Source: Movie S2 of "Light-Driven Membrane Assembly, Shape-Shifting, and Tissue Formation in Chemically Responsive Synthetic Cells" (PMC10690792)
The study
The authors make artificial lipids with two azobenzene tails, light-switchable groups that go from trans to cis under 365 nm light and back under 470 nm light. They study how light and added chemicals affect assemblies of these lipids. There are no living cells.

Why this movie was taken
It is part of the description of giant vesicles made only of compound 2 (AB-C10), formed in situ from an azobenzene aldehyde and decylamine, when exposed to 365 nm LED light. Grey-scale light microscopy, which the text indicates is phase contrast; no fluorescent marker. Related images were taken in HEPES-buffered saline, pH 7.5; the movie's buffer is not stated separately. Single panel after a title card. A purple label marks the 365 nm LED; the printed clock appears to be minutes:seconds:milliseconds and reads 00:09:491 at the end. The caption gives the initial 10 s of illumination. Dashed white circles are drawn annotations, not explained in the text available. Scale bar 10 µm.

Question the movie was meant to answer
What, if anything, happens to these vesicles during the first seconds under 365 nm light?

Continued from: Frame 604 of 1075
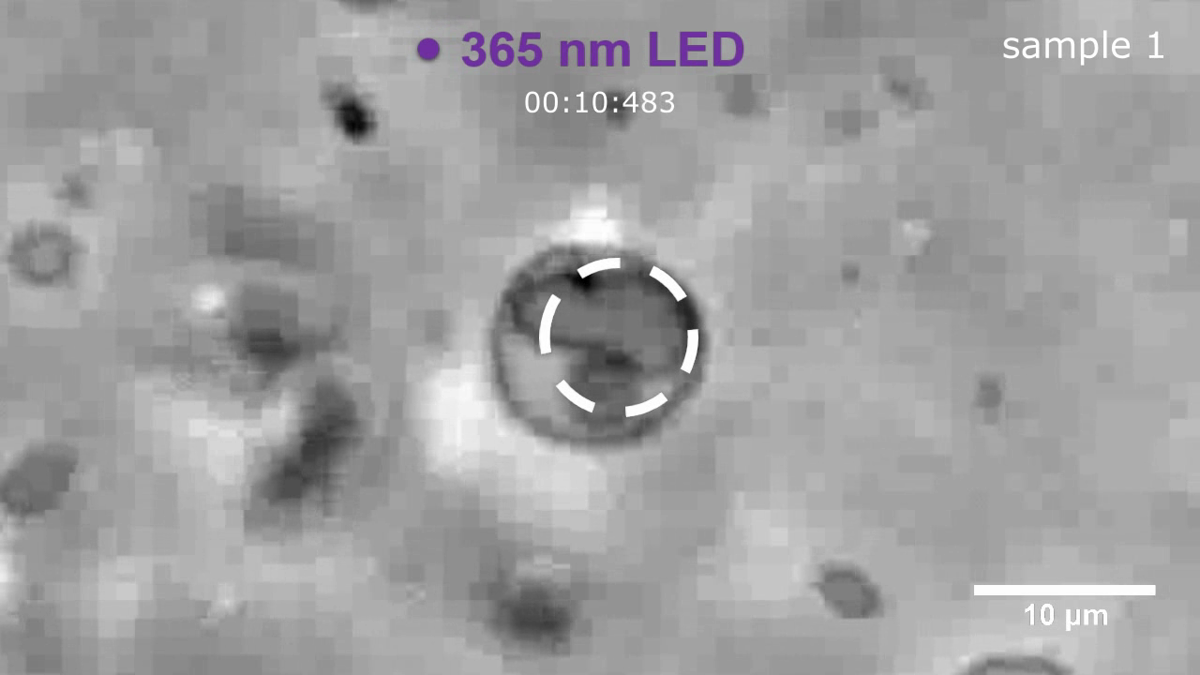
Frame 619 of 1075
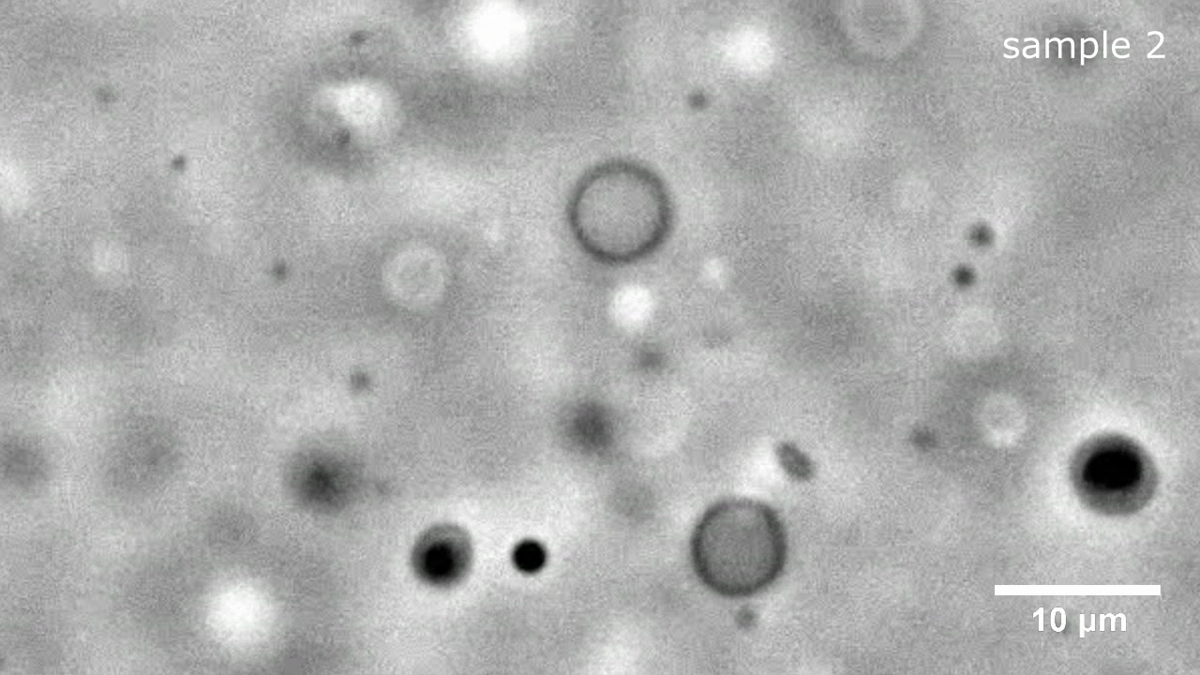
The movie has cut to a second sample, so nothing here continues from the first vesicle. No LED label is shown, so this is probably another resting state before illumination.

AB-C10 here forms simpler vesicles. Two thin-walled ones, about 6.2 and 5.7 µm across, are round, smooth and show no nested vesicle. They should make a cleaner test than sample 1: with no obvious inner membrane to draw on, growth would point more directly to cis lipids taking up more area, although hidden folds or extra bilayers remain possible. The lower vesicle has a darker interior, which in phase contrast may mean denser contents or more membrane layers, or a different focus.

Other bodies hold a very dense, off-centre core inside a paler shell, and a similar dense sphere, about 2.2 µm across, lies free. They could be droplets of unreacted precursor or tightly packed lipid, so the starting assemblies are mixed and may respond differently.

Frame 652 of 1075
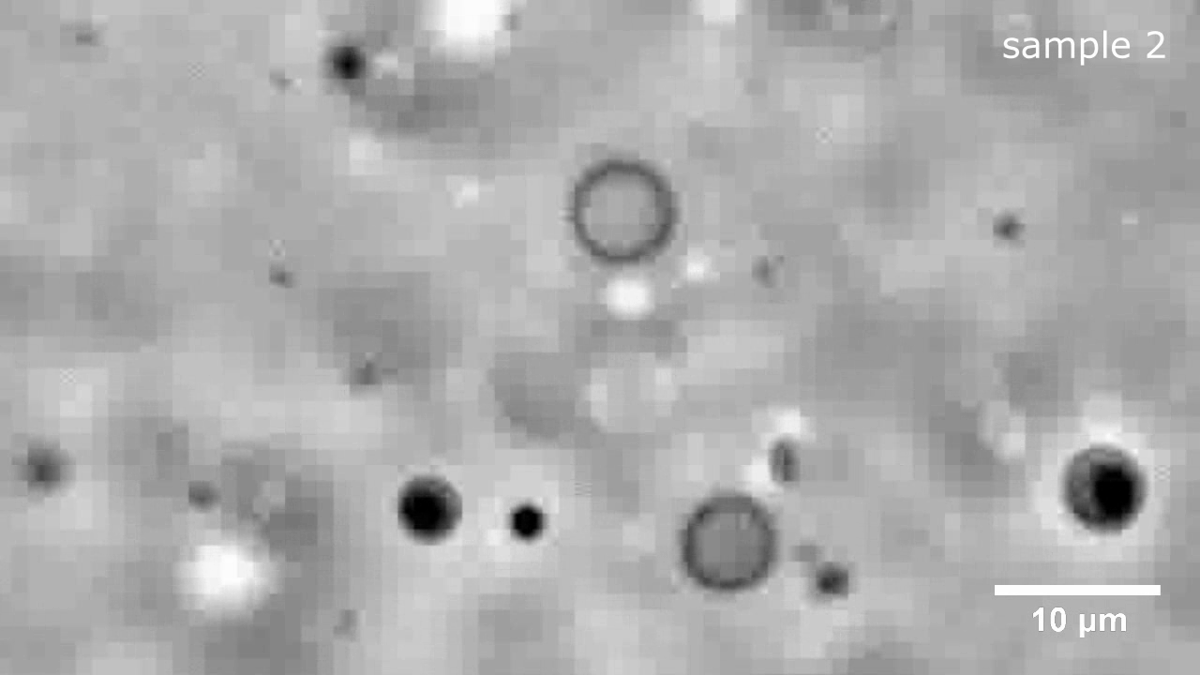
Sample 2 is still at rest, with no LED label, and its AB-C10 vesicles jostle without growing. The upper vesicle stays about 6.2-6.3 µm across, round and smooth, giving a steady baseline for the light.

The lower vesicle shows that its membrane may be slack. It becomes a tilted oval, then narrows with a small point on its right side where a tiny dark body sits, and ends round again at about its original size, with a small body just clear of that side. A vesicle with spare area could bend like this under thermal motion. The tiny body may have briefly stuck and tugged on it, or only drifted past; a bud pinching off is possible but unproven.

In the core-shell bodies, the dense core shifts position but stays inside its shell, so it is probably enclosed and either mobile or turning with the whole body. The free dense sphere nears the left-hand one, then moves away without fusing.

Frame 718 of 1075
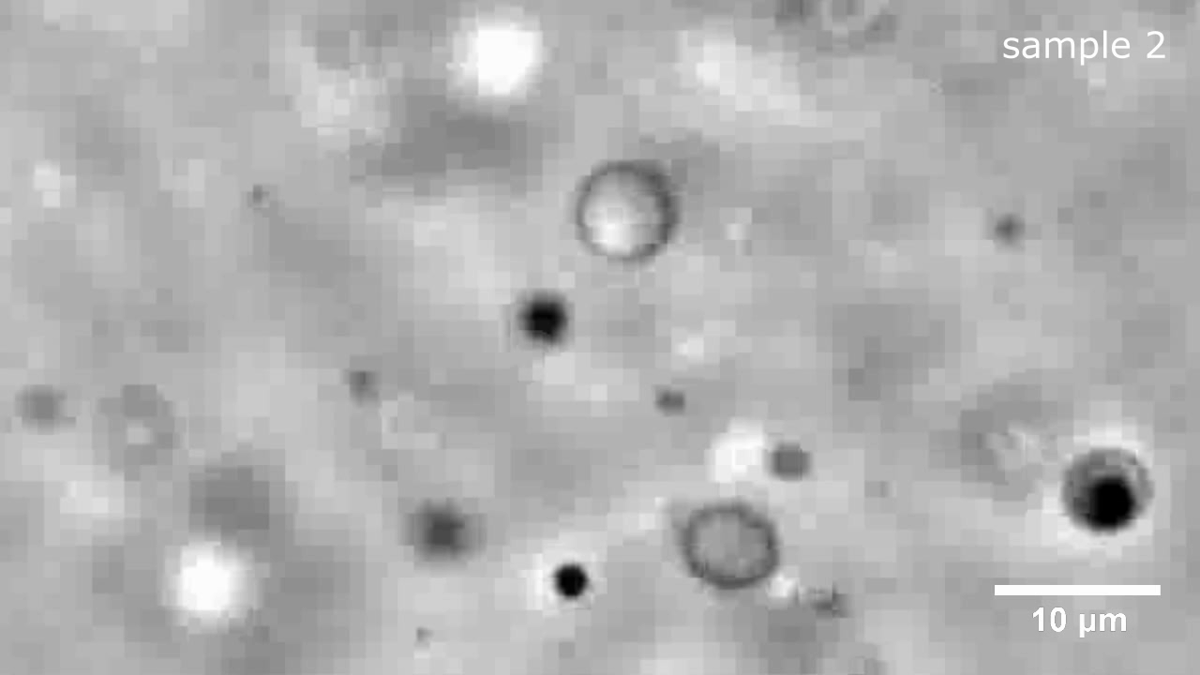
Sample 2 is still resting with no LED label, and its lower vesicle shows more clearly that AB-C10 membrane can be slack before illumination. It flattens from nearly round to an oval about 6 by 5 µm, partly recovers, then becomes oval along a tilted axis and ends closer to round. The bending recurs with no body visibly tugging on the vesicle, so thermal shape fluctuation, perhaps with some tumbling, is the likelier cause. Such spare area could later be taken up as swelling, so this vesicle is a less clean test than I suggested. Its interior also pales, making focus a better explanation than dense contents for its earlier darkness.

The upper vesicle stays round at 6.0-6.2 µm. Its interior brightens as a bright body below it disappears, probably passing above or beneath rather than entering. A dense sphere sharpens nearby while the left core-shell body blurs, which fits movement through focus, not assembly or breakdown.

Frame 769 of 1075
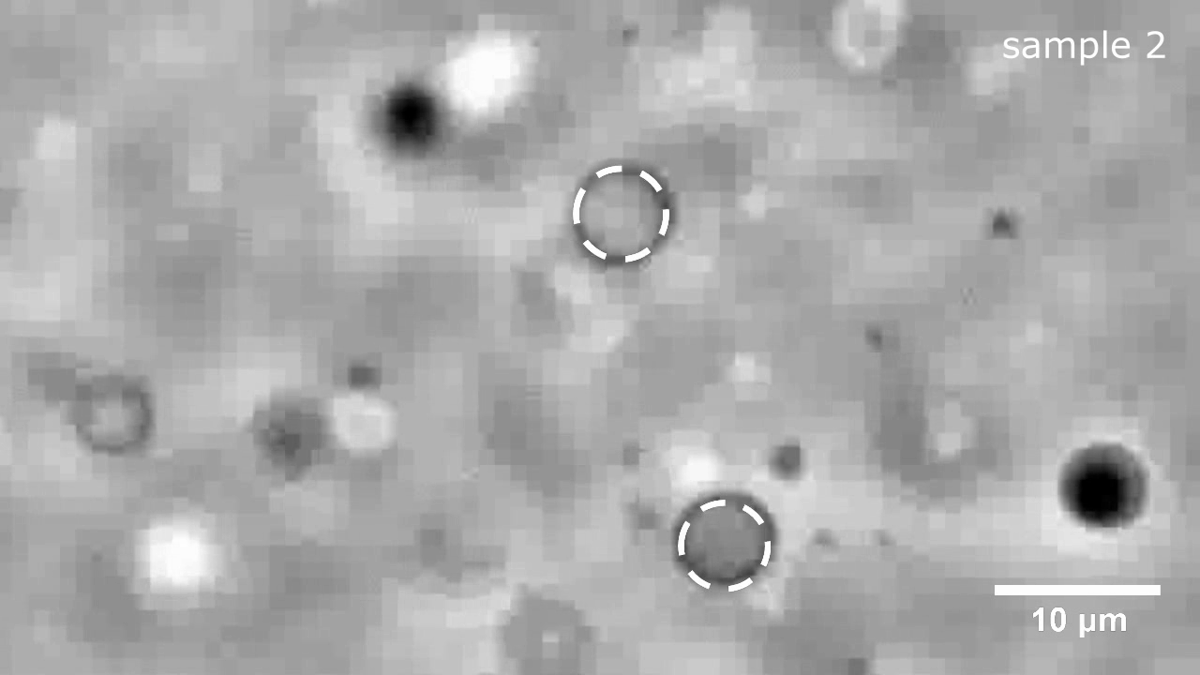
Sample 2 is still resting with no LED label, so its two AB-C10 vesicles give the size baseline. The lower one goes from a tilted oval through a slightly tall oval to nearly round, without lasting growth. This again fits slack membrane bending under thermal motion, with some tumbling possible. Both vesicles end about 6.2 µm across at their outer dark rims, slightly outside the newly drawn dashed circles, so rim lying beyond a circle cannot by itself count as expansion.

The bright spot over the upper vesicle slides off and reappears just below it while the wall stays intact, supporting a body passing above or beneath.

In the right-hand core-shell body, the dense core shifts from low in its shell to near the centre while the shell keeps its width, probably because the body turns or the core moves. Elsewhere dense spheres fade or sharpen, and a pale and a dark body come to adjoin without fusing, consistent with diffusion through the focal plane.

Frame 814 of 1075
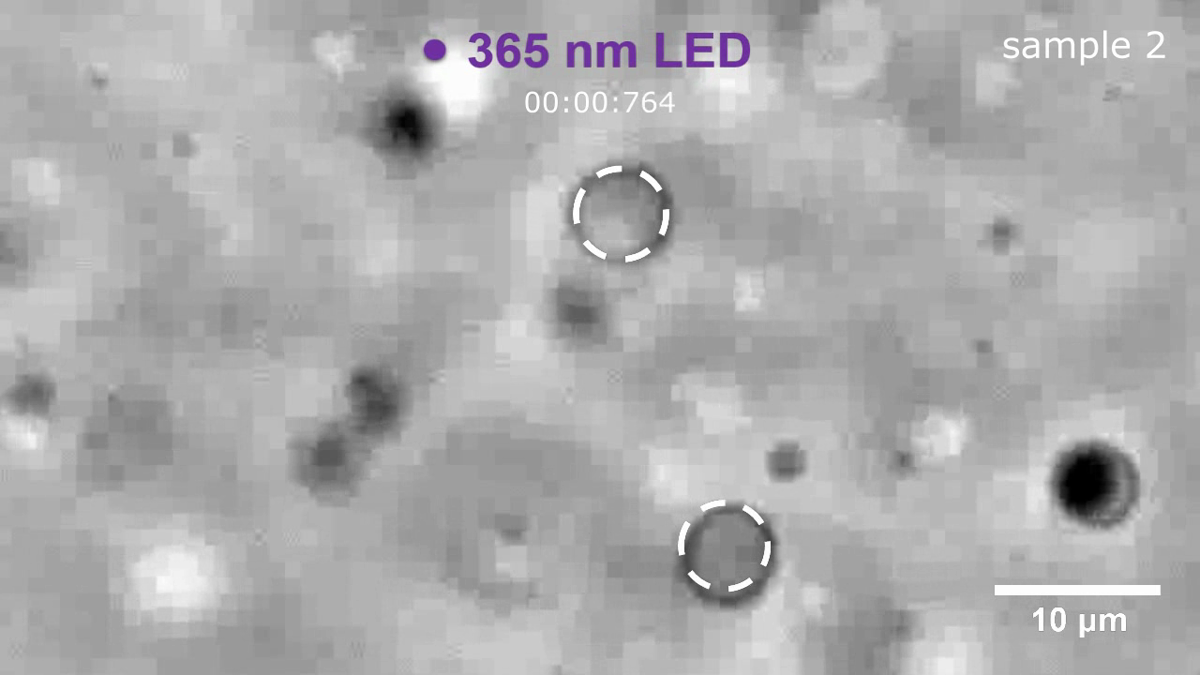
The 365 nm light comes on during this interval, but neither circled AB-C10 vesicle has clearly expanded by 0.76 s. Both stay closed and nearly round, about 6.0-6.3 µm across at their outer rims. The lower one drifts downward by roughly half a micrometre, so its rim beyond the circle there reflects movement rather than growth. Azobenzene changes shape within picoseconds of absorbing light, but converting many lipids depends on light dose, and swelling also needs membrane and water to move. A short delay therefore fits sample 1, whose outer bulge became visible only by 1.26 s. In the lower vesicle, any early area gain could also be hidden in its slack.

In the right-hand core-shell body, the dense core moves off-centre and exposes a finely ringed crescent of shell, without the whole body widening. The rings could be stacked bilayers or optical fringes, and the core had already moved before illumination.

Two dark bodies form a dumbbell already at 0.03 s, so contact or overlap by diffusion is likelier than a light response.

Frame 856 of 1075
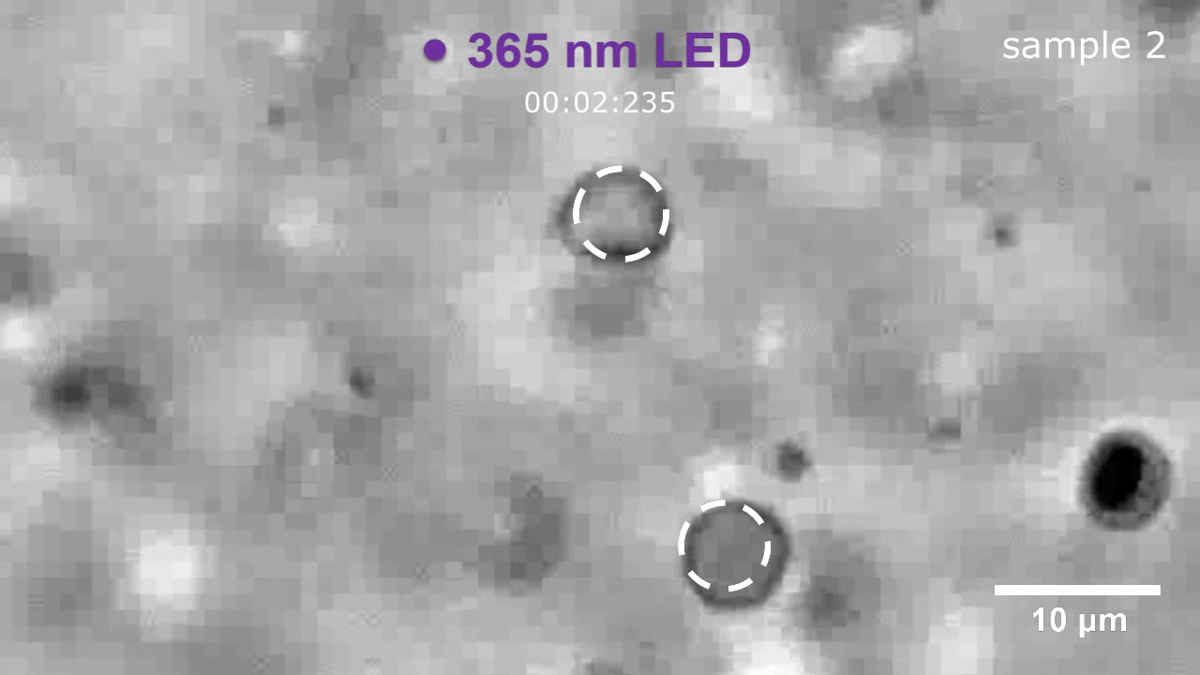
Both circled AB-C10 vesicles now respond to the light, but in different ways. The lower one expands while staying nearly round, from about 6.0 to 6.7 µm across, gaining most of this between about 0.8 and 1.2 s and the rest by about 1.8 s. If it is a sphere, area rises by roughly 25% and volume by about 40%, so water must enter, although its earlier slack could have supplied some membrane. The upper vesicle, round throughout the baseline, becomes a wide oval by about 1.5 s, about 7.0 by 6.1 µm, and flattens further while its projected area hardly changes. That fits cis lipids adding area faster than water can fill it, leaving the membrane slack; a dark body that approaches beneath may also press or pull on it.

In the right-hand core-shell body, the dense core goes from near-round to a tilted oval about 1.5 times longer than wide, more than it ever showed at rest, while its shell lengthens slightly. The core is probably soft and deforming as its lipids switch, although turning of an uneven body is still possible.

The dumbbell's lobes stay distinct until they fade, probably out of focus, so no fusion is seen.

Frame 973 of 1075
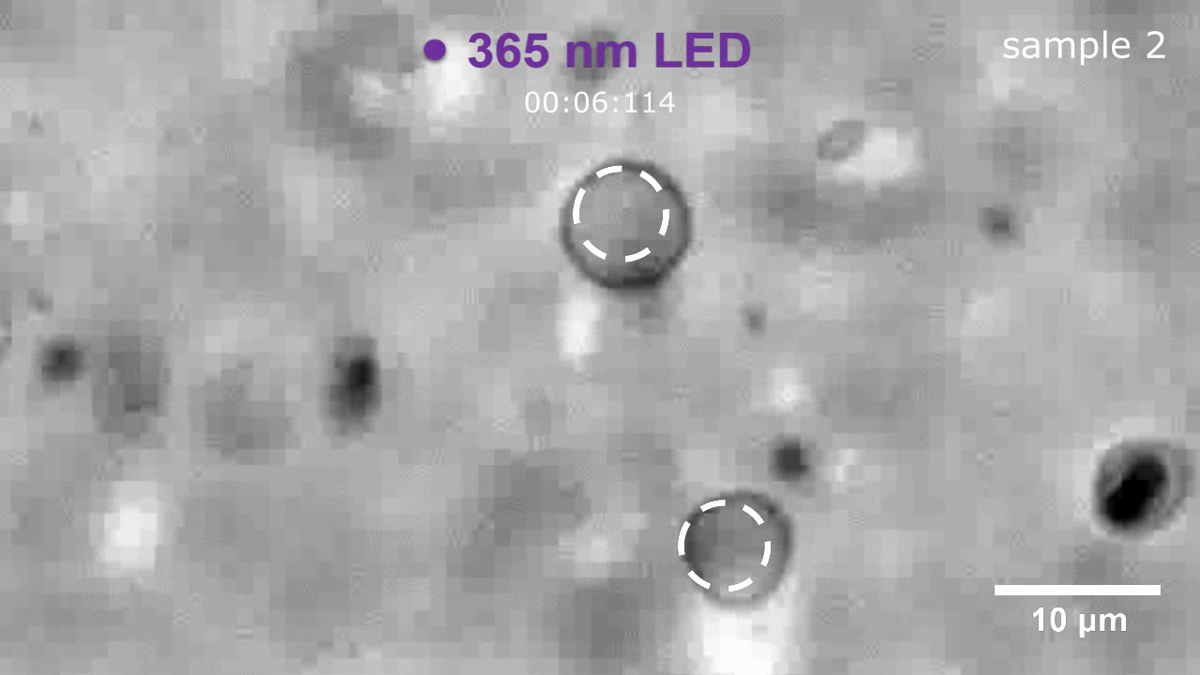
The upper vesicle quickly fills out and becomes the stronger responder, while the lower one nearly stalls. The upper vesicle's oval outline rounds to about 7.3 µm between 2.2 and 2.8 s and reaches about 7.7 µm by 3.4 s; it then grows slowly to about 7.9 µm by 6.1 s, with passing ovals. Rounding with growth fits my slack-membrane reading: cis AB-C10 may have added area first, with water then entering to fill it.

Its diameter is up by about a quarter since rest, so if spherical it has gained about 55% in area and nearly doubled in volume. Packing changes alone would rarely give that much, so hidden bilayers or attached lipid probably contribute. A dark body remains beneath it, fading and sharpening, so fusion is not shown. The lower vesicle creeps from about 6.7 to 6.9 µm, perhaps because it has less membrane to recruit or is near its light-set balance.

In the right-hand core-shell body, the core keeps drawing out, from about 1.5 to 2 times longer than wide, sometimes two-lobed. It narrows as it lengthens and stays elongated at several angles, which turning of a fixed shape would not readily give, so its lipid is probably deforming under the light. A ringed crescent of shell reappears beside it.

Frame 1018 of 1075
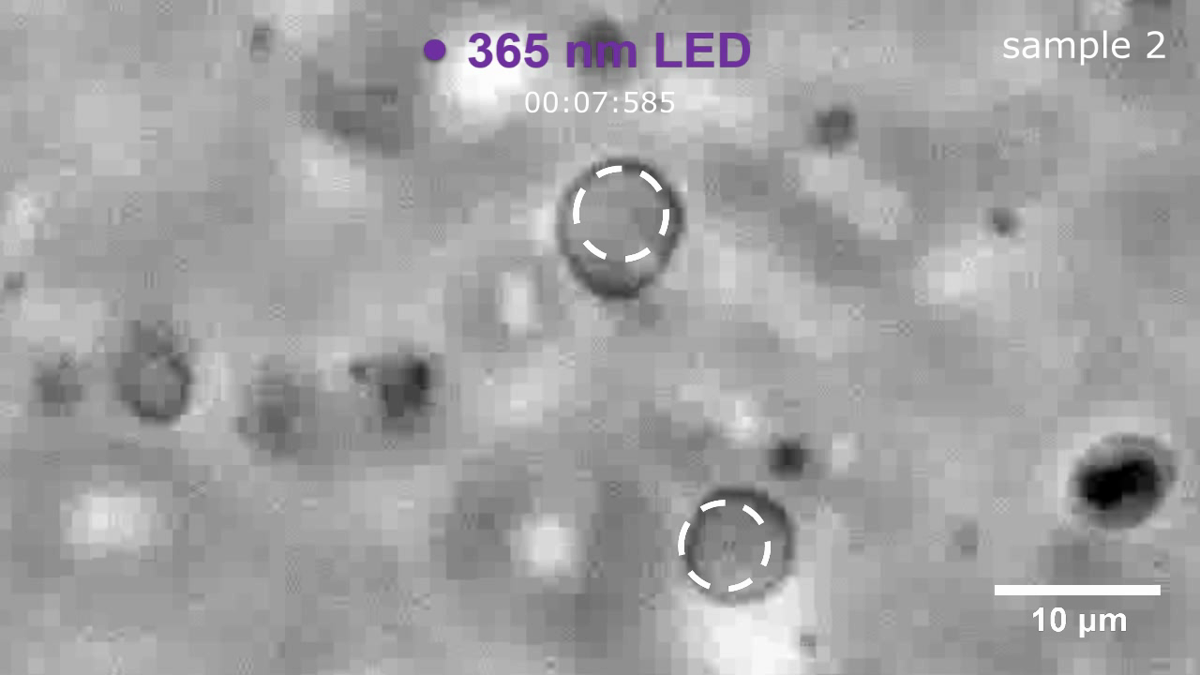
The upper AB-C10 vesicle now changes shape more than it grows. It elongates by about 6.85 s to roughly 8.5-9 by 7.2 µm and stays oval, about 8.6 by 7.5 µm at the end. Treated as an ellipsoid elongated along one axis, that holds about the same volume as the earlier 7.9 µm sphere, so water entry has probably slowed while a little slack membrane remains. The narrower end points toward the dark body beneath, so adhesion or a tug there is possible; contact is not proven. The lower vesicle stays near 6.8-7.0 µm, so it has almost stopped growing.

In the right-hand core-shell body, the core swings toward level and ends two-lobed inside a nearly round shell. It stays about twice as long as wide as it turns and never shows the near-round outline it had before the light, so the body does turn, but the stretching itself looks like a lasting response rather than a view.

Toward the left, a dense body loses its compact outline and becomes an irregular, wedge-shaped clump with a small tip. It could be coming apart, turning, or overlapping a smaller body, and no fusion is shown. The ring and dense sphere beside it sharpen and fade, consistent with movement through focus.

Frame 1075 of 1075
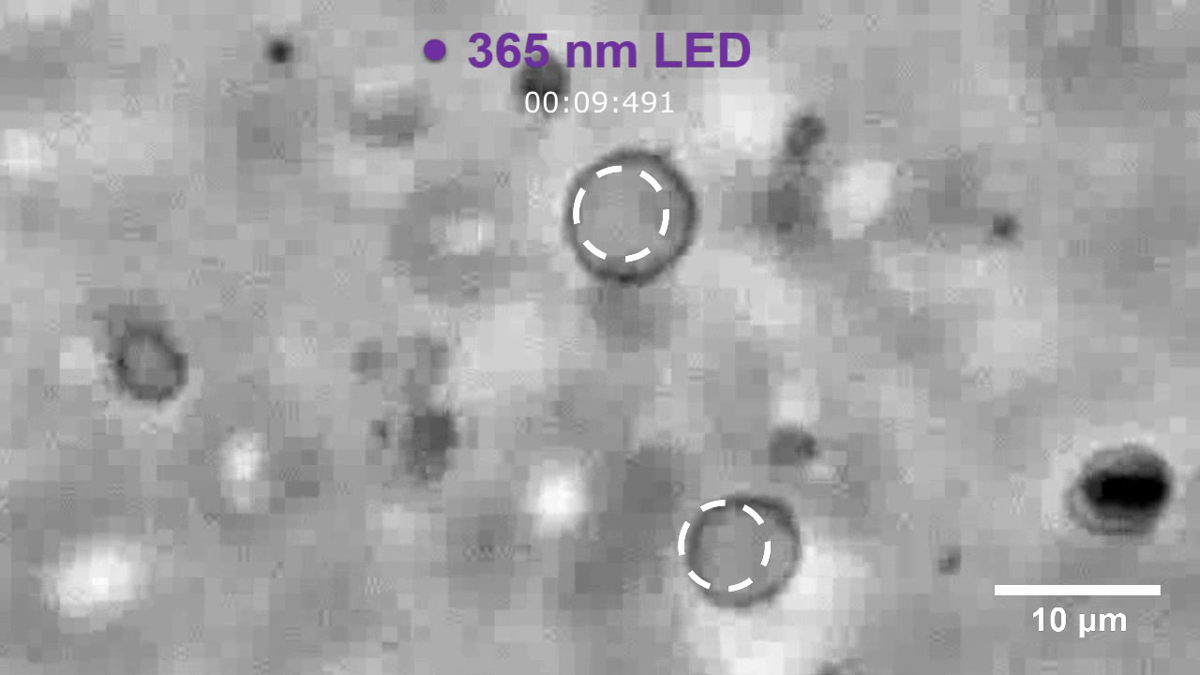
The upper AB-C10 vesicle loses most of its elongation: still oval at about 8.6 s, it becomes nearly round by about 8.9 s and ends about 8 µm across. Its projected size barely changes, so slack membrane may be filling out with a little more water, or a long vesicle may have turned. A blurred dark body stays beneath it as it rounds, which weakens my idea of a steady tug. The lower vesicle stays near 7 µm.

Toward the left, the clump opens into separate dark bodies, so no fusion occurred there. The right-hand core remains about twice as long as wide and ends as a level bar with ringed shell below it. Its elongation has outlasted several changes of angle, which supports lasting deformation under the light.

Across both samples, three circled vesicles expanded soon after illumination without visibly bursting. If spherical, they gained roughly 35-65% in area, so cis packing alone is unlikely to explain the larger gains; recruited membrane and water entry remain inferences.

